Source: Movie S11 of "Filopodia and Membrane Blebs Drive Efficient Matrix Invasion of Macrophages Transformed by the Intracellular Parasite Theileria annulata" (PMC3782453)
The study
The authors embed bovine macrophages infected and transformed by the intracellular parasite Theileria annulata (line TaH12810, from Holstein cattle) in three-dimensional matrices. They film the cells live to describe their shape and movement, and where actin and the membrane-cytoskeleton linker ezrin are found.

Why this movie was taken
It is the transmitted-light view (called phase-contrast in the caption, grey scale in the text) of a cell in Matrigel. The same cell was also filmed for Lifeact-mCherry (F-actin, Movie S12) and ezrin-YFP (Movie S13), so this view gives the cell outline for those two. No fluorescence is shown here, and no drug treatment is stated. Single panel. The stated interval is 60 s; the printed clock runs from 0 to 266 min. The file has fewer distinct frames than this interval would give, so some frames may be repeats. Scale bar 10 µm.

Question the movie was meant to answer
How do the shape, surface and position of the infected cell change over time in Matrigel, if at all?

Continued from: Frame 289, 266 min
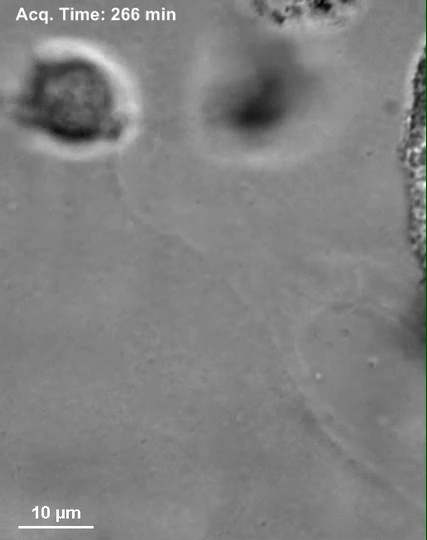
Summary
This *Theileria*-transformed macrophage alternates between a polarised lobe-and-body form and a rounded dividing form. At first it holds a spiky lobe beyond a narrow neck, while its smooth rear blebs without moving the cell forward (0–16 min). It then rounds up, grows fine spikes and reabsorbs the lobe, becoming a sphere about 15 µm across by 101 min. Its nuclear boundary disappears by 71 min, and ezrin-YFP in the companion film spreads evenly through the cell by 86 min, so it has very likely entered mitosis. It furrows by 121 min and has formed two rounded daughters by 126 min.

The sharper daughter gathers its spikes into a crown by 166 min and rebuilds lobe, neck and body by 201 min. From about 226 to 266 min its body passes through the nearly fixed neck into the lobe and the rear is drawn in. The defocused sister moves away on a diverging axis. Actin polymerisation probably builds the spikes, while cortical actomyosin tension rounds the cell and empties the rear. No molecule is visible here, but the companion films of this cell show F-actin concentrated in the spiky lobe and ezrin strongest in the smooth rear cortex, including where it blebs. Both surround the dividing sphere, then separate again in the daughter. Whether ezrin shapes these surfaces is untested; mouse macrophages invade Matrigel without ezrin-family proteins (PMC11535515).

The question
The movie answers the question clearly for shape and surface, and only partly for position. Shape goes from lobe-and-body (0, 12 min) to sphere (101 min), to two daughters (126 min) and back to lobe-and-body (201–216 min). Surface changes from polar spikes with rear blebs, to spikes all round, to polar spikes again. The mother hardly moves for about 116 min. The sharper daughter does move: between 226 and 266 min its leading edge gains about 5–7 µm, its back edge about 10 µm and the centre of the whole cell about 9 µm. Part of this is transfer into a lobe already in place, and defocus blurs the final edges. The sister's path is blurred, and depth movement cannot be measured. One dividing cell cannot show how typical this is.

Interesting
1. The sharper daughter's new crown faces the same way as the mother's lobe (0, 166, 216 min). In the companion film a small ezrin-rich tuft stays at the old lobe site through the rounded stage (91–116 min), where a knob appears at 126 min. A cortical landmark or a softened gel path may persist through division. Confidence is low to moderate: one daughter, and the sister points elsewhere. Test: track ezrin-YFP and Lifeact through many divisions, with gel beads to report deformation.

2. The neck stays almost fixed while the body shrinks and the lobe swells (226–261 min), suggesting a local gel constriction, or a contractile ring, through which the rear is emptied. Ezrin remains concentrated in the shrinking rear in the companion film. Confidence is high for the transfer, low for its cause. Test: image labelled matrix, nucleus and myosin in 3D, and inhibit ROCK or matrix proteases.

3. The faint matrix line, which met the mother's rear at 0 min, extends by 266 min through the area the daughter's body vacated. It may be a tunnel wall or deposited membrane. Confidence is low, because focus varies. Test: stain matrix and membrane, and see whether later cells reuse the track.

